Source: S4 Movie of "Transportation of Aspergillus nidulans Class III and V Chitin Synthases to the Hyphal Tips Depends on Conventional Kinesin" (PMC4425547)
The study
The authors use live imaging of the filamentous fungus Aspergillus nidulans to ask how two chitin synthases (cell wall enzymes), ChsB (class III) and CsmA (class V), are moved and positioned inside hyphae, and whether the microtubule motors kinesin-1 (KinA) and kinesin-3 (UncA) play a part.

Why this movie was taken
It is the wild-type reference for GFP-ChsB, to be compared with kinesin-deletion strains; such movies of the hyphal tip region were used to make kymographs. Both kinesins are present. The strain is probably EB-5, with GFP-ChsB expressed from the native chsB promoter, grown in glycerol minimal medium. One panel, one channel: GFP-ChsB by wide-field fluorescence, apparently shown in inverted grey (darker means more signal). Single GFP molecules cannot be detected, and the type of vesicle carrying the signal is not defined. Frames about 200 ms apart, about 60 s in total; the printed clock is in seconds. Scale bar 5 µm.

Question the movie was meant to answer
Where is the GFP-ChsB signal along the hypha, and does it move, in which directions and how often?

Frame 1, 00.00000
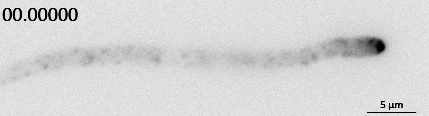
This hypha is a polarised cell that grows only at its tip, where chitin synthases such as ChsB, which span the membrane, spin chitin into the new wall. ChsB has to be delivered there on membrane carriers. In A. nidulans and other filamentous fungi, kinesins carry cargo along microtubules toward the tip, dynein carries it back, and actin with myosin handles much of the final delivery. Vesicles commonly gather in the Spitzenkörper before fusing, and endocytosis just behind the apex can retrieve membrane proteins for reuse. With both KinA and UncA present, this movie sets the normal pattern and traffic of GFP-ChsB, against which the kinesin deletions can be judged.

The cell is already strongly polarised: GFP-ChsB is concentrated in a cap about 1 µm across at the very apex, and its signal falls off over the next 5 µm or so. The cap probably combines enzyme in the apical membrane with vesicles waiting behind it, which wide-field imaging cannot separate. Farther back, the cytoplasm holds weak, uneven signal with a few faint puncta, including one in the distal shaft (close-up). These may be transport carriers or other membrane compartments; one frame cannot say whether they move, or which way. Paler stretches could be organelles such as nuclei or vacuoles that exclude the protein.

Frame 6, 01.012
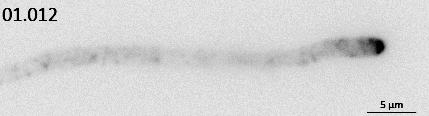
The cell holds its ChsB pool at the apex while the weaker signal behind it reshuffles. The apical cap stays in place over this second, so any delivery or retrieval is not changing its position visibly. Hyphae of this species typically grow about a micrometre or less per minute, too slow to show as tip advance here.

Several puncta, including the one in the distal shaft, remain within a fraction of a micrometre of where they started. Microtubule motors in filamentous fungi commonly carry cargo at 1–3 µm/s, so these compartments are not making sustained runs now; they may be paused carriers, membrane-tethered structures or other organelles. The finer subapical texture changes between frames, probably from small mobile carriers, but noise and focus contribute, and I cannot follow one far enough to assign a direction. The pale stretch about 20–22 µm behind the tip keeps its place, with roughly half the signal of the cytoplasm just behind it, so an organelle that excludes ChsB remains a good explanation.

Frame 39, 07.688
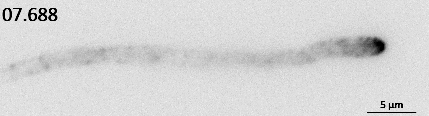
The hypha keeps its ChsB pool at the apex for nearly seven more seconds while some carriers move behind it. The cap does not shift and shows no clear gain or loss, although its densest part is at the top of the display range, so a small loss would not show. Balanced delivery and retrieval would look like this, and so would a pool that exchanges slowly.

Behind it, ChsB compartments differ in mobility. The distal punctum near the cell edge, and stronger ones about 23 and 30 µm behind the tip, stay within a few tenths of a micrometre, while a carrier at 1–3 µm/s would cover 7–20 µm. In other A. nidulans hyphae, 95% of internal ChsB puncta carry a trans-Golgi marker, and cisternae hold the enzyme for about a minute (PMC5880334), so these are probably trans-Golgi cisternae. Fainter signal does travel: from about 3 to 5.5 s one patch moves away from the tip, from about 14 to 18 µm back at nearly 2 µm/s, probably a motor-driven carrier. From 5 to 7 s another shifts about 1 µm tipward before stopping some 4 µm behind the tip.

The pale mid-shaft stretch keeps its place, as an excluding organelle would.

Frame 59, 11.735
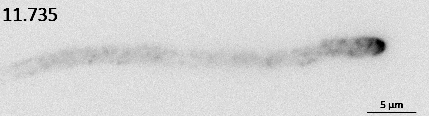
The hypha still holds ChsB at its apex: the cap stays in place with little change in signal, so these four seconds give no sign that supply and removal have fallen out of balance.

Along the shaft, the slow ChsB compartments keep their sites. The one at the cell edge about 12 µm behind the tip, already there in the first frames, has moved no more than about 0.1 µm in nearly 12 s. A motor-driven run would have carried it more than 10 µm, so it is probably a tethered or resident compartment such as a trans-Golgi cisterna. The compartment 23 µm back is just as stationary, and the distal edge punctum holds its position while growing fainter toward 11 s, which could mean focus loss or dispersal. The weaker spot farther from the tip fades within about a second, with no traceable departure.

Just behind the cap, the signal grows patchier as paler pockets shift, probably through rearranging carriers and excluding organelles. No directed run stands out in this interval.

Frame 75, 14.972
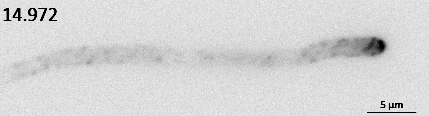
The hypha keeps its apical ChsB pool in place for another three seconds while new signal approaches it from behind. From about 13 to 15 s a patch of ChsB moves tipward from roughly 3.7 to 1.3 µm behind the apex, at about 1.3 µm/s, and stops against the rear of the cap. The zone of strong signal reaches about 2 µm back by 15.0 s, compared with about 1.3 µm before. This is probably one or more carriers joining the vesicle-rich apex; overlapping depths hide whether they fuse. The speed would suit a microtubule motor or myosin, and the movie cannot say which.

Along the shaft, slow ChsB compartments remain the easiest to follow. Those about 8, 12 and 23 µm back hold within a few tenths of a micrometre. Even at 1 µm/s, a steady run would have carried them about 3 µm, so they are probably tethered or resident. Farther back, spots sharpen and fade without a traceable path, so they give no direction.

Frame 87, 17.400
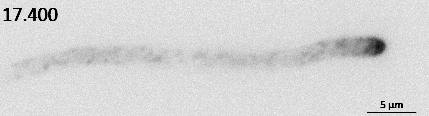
A ChsB carrier now runs toward the tip through the pale mid-shaft stretch: from about 15.2 to 17.2 s a spot advances from roughly 21 to 18.3 µm behind the apex, at about 1.3 µm/s, and is strongest where it slows. That speed suits kinesin-driven transport along a microtubule, although the motor is not labelled. It is easy to follow here because the surrounding cytoplasm holds so little ChsB; the same carrier elsewhere could be lost in the background.

The hypha keeps its ChsB pool at the apex, with no visible tip advance. Signal 2–3 µm back dips by about a seventh near 16.6 s while the last 2 µm hold theirs, so the strong zone briefly has a sharper rear limit. Carriers may be redistributing, but a small focus change could do the same.

The compartment about 23 µm behind the tip holds its place throughout, and another about 35 µm back wavers within roughly half a micrometre, so both are probably tethered or resident. The spot 12 µm back weakens without a visible departure.

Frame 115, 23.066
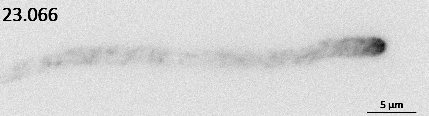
ChsB carriers now run away from the tip. The spot that had moved tipward through the pale stretch reverses near 17.3 s and travels back from about 18.5 to 20.6 µm behind the apex by 18.5 s. A second patch moves from about 8 to 11 µm back between 18.7 and 20.3 s. Both go at roughly 1.7–2 µm/s, fitting dynein-driven transport, although the motor is not labelled. A reversal on one path suggests a carrier that can use motors of either direction, or one that switches between microtubules.

The hypha keeps ChsB concentrated at its apex without visible tip advance. The densest part of the cap is weakening, while the whole hypha fades by a few per cent, so bleaching probably contributes.

The compartment about 23 µm behind the tip stays within roughly half a micrometre, and so does the one near 35 µm until it blurs around 21 s. From about 20 s a second compartment is seen about 33 µm back, and by 22–23 s the two lie about 1 µm apart; I see no approach and no splitting, so both may simply have come into focus.

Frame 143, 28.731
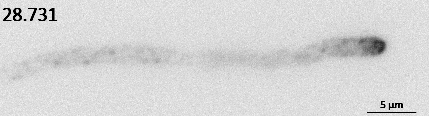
A ChsB carrier again shuttles through the pale mid-shaft stretch. From about 23.7 to 26 s a spot moves tipward from roughly 19.6 to 17.3 µm behind the apex, at about 1 µm/s, and a fainter one appears to return to about 19.5 µm by 28 s. Repeated to-and-fro movement in one place suggests a microtubule track there that carries traffic both ways, probably by kinesin and dynein.

The hypha keeps its ChsB pool at the apex, with no visible tip advance. The first micrometre loses nearly a tenth of its signal, about twice the fractional loss along the shaft, and by 28.7 s the strong zone grades back almost 3 µm. Carriers may be rearranging, but bleaching and a small focus shift also contribute.

The two distal ChsB compartments (about 33 and 34 µm back) behave as separate structures. The tipward one stays within about 0.3 µm; the rearward one drifts up to half a micrometre away from the tip by 26.9 s, then blurs, too slowly for a motor run. The compartments about 23, 28 and 30 µm back keep their sites. The 30 µm one is clearest at 28.7 s but was already there, so it is not a newly stopped carrier.

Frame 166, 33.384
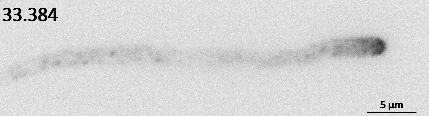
A ChsB carrier makes the longest run so far, away from the tip: between about 30 and 33 s a faint spot travels from roughly 25.5 to 30 µm behind the apex, at about 1.5 µm/s. It first becomes distinct close behind the site-bound compartment 23 µm back, so it may have left that compartment, though a carrier passing or pausing there would look the same. The direction and speed fit dynein.

The hypha keeps its ChsB pool at the apex, with no visible tip advance. The diffuse rear of the cap at 28.7 s was brief: the strongest signal is again confined to about the last 1.5 µm from 30.8 s. The apex now fades little more than the shaft, as shared bleaching would do.

The ChsB compartments about 23, 28, 30 and 33 µm behind the tip remain near their sites through the run, so carriers pass among them without displacing them. About 35 µm back, a faint spot is seen from 31.8 s, close to where the drifting compartment blurred earlier. The same structure may have returned to focus, which would fit local wandering, but its identity is uncertain.

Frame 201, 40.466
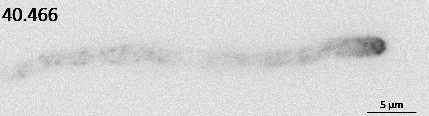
Two neighbouring ChsB compartments briefly come together in the distal shaft. The rearward one, about 34.4 µm behind the tip at 36 s, moves tipward until it cannot be separated from its neighbour near 33.6 µm at 38 s; by 39–40 s a weak spot lies again about 1 µm behind. Local wandering into contact and out again would explain this at such low speed, and membrane exchange between them is possible but not visible.

Nearer the tip, from about 37.8 s ChsB signal creeps away from the apex, from roughly 9.6 to 11 µm back by 40.5 s. At about 0.5 µm/s this is slower than the earlier runs; it could be a carrier that stops and starts, or membrane carried by the cytoplasm.

The hypha keeps its pool at the apex with no visible tip advance. Cap and shaft both fade by about 6%, so shared bleaching explains this better than loss of enzyme from the apex. The compartments about 23, 31 and 33 µm back keep their sites to the end of the interval, while the 28 µm one fades after about 37 s without a traceable departure.

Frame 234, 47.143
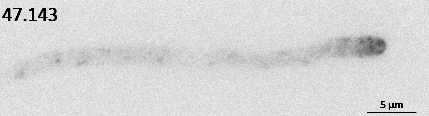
The hypha keeps ChsB concentrated at its apex, with no visible tip advance, but the pool becomes less compact. The strongest signal falls off within about 2 µm through 44 s; from about 45 s its rear limit lies near 3 µm. The change comes mainly from the front: the first micrometre loses about 15% of its signal, while the zone 2–3 µm back keeps its own and the shaft fades by only a few per cent. Some ChsB may have moved from the dense apical store into the membrane or vesicles behind it, but defocus of the compact store would also flatten the profile, so this is not evidence of net delivery or retrieval.

The slow rearward movement behind the apex continues to about 12 µm back by 42 s. Along the shaft, ChsB compartments about 23, 31 and 33 µm behind the tip keep their sites, strengthening the case for tethered or resident membranes. The 31 µm one is probably the same compartment seen near 30 µm earlier, having crept less than a micrometre rearward. Another becomes distinct about 37 µm back and then also stays put.

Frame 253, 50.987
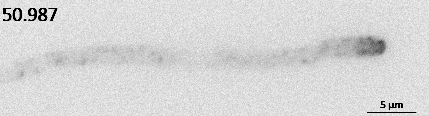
The hypha keeps its ChsB pool spread over the last 2–3 µm, with no visible tip advance. This broader, speckled zone has now lasted about six seconds since 44.9 s, with a fairly clear rear boundary near 3 µm, so momentary flicker is a weaker explanation. In other A. nidulans hyphae, ChsB in the apical membrane extends 3–4 µm back, to the collar where endocytosis takes it up (PMC5880334), so the boundary may mark that membrane domain now that the dense apical store is less prominent. Rearranged carriers or a lasting focus change remain possible, and no arrivals can be seen.

Along the shaft, the ChsB compartments about 23, 31 and 33 µm behind the tip stay within a few tenths of a micrometre. Another about 8 µm back also holds still; a compartment has recurred within about half a micrometre of this site for most of the movie, so tethered or resident membrane is likelier than a succession of paused carriers. Two fainter spots about 28 µm back begin to move slowly toward the tip from about 49.5 s, much too slowly for a steady motor run. No fast run is traceable here.

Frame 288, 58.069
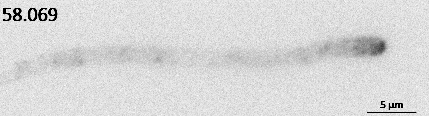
The hypha draws its strongest ChsB signal back toward the apex, with no visible tip advance. The broad, speckled zone keeps its rear boundary near 3 µm until about 56 s, then the steepest fall lies within the last 2 µm by 57.5 s. Carriers may have rearranged or dispersed behind the apical membrane, but a focus change could again do the same. The wider zone therefore looks like a temporary state lasting about eleven seconds rather than steady build-up of enzyme, and no arrivals or fusions can be seen.

Along the shaft, not all ChsB compartments stay put. Two spots about 28 µm behind the tip creep tipward by one to two micrometres, the leading one slowing near 27 µm, and they can no longer be separated by about 56.5 s. At roughly 0.2–0.3 µm/s, slow transport, cytoplasmic flow or attachment to a moving organelle could carry them. The compartments about 8, 23 and 33 µm back recur within roughly half a micrometre of their sites and still look tethered or resident. The 37 µm spot fades without a visible departure, and no fast run is traceable in this interval.

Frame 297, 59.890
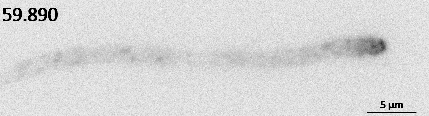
The hypha ends the minute with ChsB still concentrated at its apex and no visible tip advance. The pool keeps nearly the same profile over these two seconds, with the first micrometre only about a quarter stronger than the zone 2–3 µm back; small changes in its apparent length are within frame-to-frame flicker.

Along the shaft, the ChsB compartments about 23 and 33 µm behind the tip hold their sites, so they remain probably tethered or resident. The one near 31 µm shifts rearward by about half a micrometre or more, slow wandering rather than a motor run. Signal about 26 µm back is not a new arrival from nowhere: the slowly advancing pair has crept to about 26.5 µm, and a spot near the opposite edge had already been seen there on and off.

Over the minute, the movie shows a persistent apical pool, several site-bound compartments and occasional faint carriers running both ways at about 1–2 µm/s. Supply balanced by retrieval would suit that picture, but no fusion or uptake is visible, and the motors are not labelled.

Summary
The hypha is a polarised cell that builds wall at its tip, so it must keep ChsB, a membrane-spanning enzyme, concentrated there. In other A. nidulans hyphae, ChsB that diffuses back from the apex is taken up by endocytosis, passes through the trans-Golgi network and returns to the tip on secretory vesicles (PMC5880334). Here the apical pool persists for 60 s, while the tip advances by no more than about 0.2 µm, near the measurement limit.

The pool does change form. It starts as a compact, intense cap of about 1 µm, its dense core weakens mostly between about 15 and 40 s, and strong signal reaches about 3 µm back from 45 to 56 s before its rear limit moves tipward again. The whole hypha fades by about a quarter, so bleaching explains much of the paling, but the first micrometre loses more than a third.

Behind the apex, weak signal fills the cytoplasm. ChsB compartments about 8, 23, 31 and, from about 20 s, 33 µm back stay near their sites, so they are probably trans-Golgi cisternae or other tethered membrane. Fainter carriers run between them.

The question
Location is clear: GFP-ChsB is strongest in the last 2 µm in every frame, falls off over about 5 µm, and continues weakly along the shaft with scattered puncta.

It also moves, in both directions. Tipward runs pass from about 3.7 to 1.3 µm behind the apex (13–15 s) and through the pale mid-shaft stretch (15–17 and 24–26 s), at about 1–1.3 µm/s. Rearward runs are seen at 3–5.5, 17–18.5, 19–20 and 30–33 s, at about 1.5–2 µm/s, with a weaker return at 26.5–28 s and slower movement at 38–42 s. The longest, at 30–33 s, covers about 4.5 µm. That is about nine movements in a minute over some 35 µm, a lower limit because carriers are faint and show best where the cytoplasm is pale. The count is too small to name a dominant direction. The speeds fit kinesin, dynein or myosin, but the motors are not labelled. The companion wild-type GFP-CsmA movie shows longer, clearer runs both ways; the two kinesin-deletion GFP-ChsB movies show few comparable fast runs, but one hypha each, with different brightness, cannot settle which kinesin matters.

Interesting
1. The dense apical core pales more than the shaft, while the zone 2–3 µm back loses no more than the shaft. ChsB may pass from a vesicle store into the membrane behind it, bleached enzyme may be replaced slowly, or the core may leave focus. I am fairly sure of the change, whose early part is hidden because the core is at the top of the display range, and unsure of its cause. Apical photobleaching recovery, with bleaching controls and z-stacks, would test this.

2. A spot runs tipward and then back through the same mid-shaft stretch at 15–18.5 s, and tipward again with a probable return at 24–28 s. It could be one carrier switching motors or several sharing a track. The first reversal is clear and the second return weak. Co-imaging with microtubules and with endosome and secretory-vesicle markers would distinguish these.

3. The pale stretch moves tipward, its centre going from about 21 µm back at 0 s to about 19 µm by 55 s, with both edges shifting, while the compartment 23 µm back stays. A nucleus or vacuole excluding ChsB is probably migrating at about 2 µm/min. I am fairly sure of the movement and unsure of the identity. Nuclear and vacuolar markers imaged with GFP-ChsB would test this.

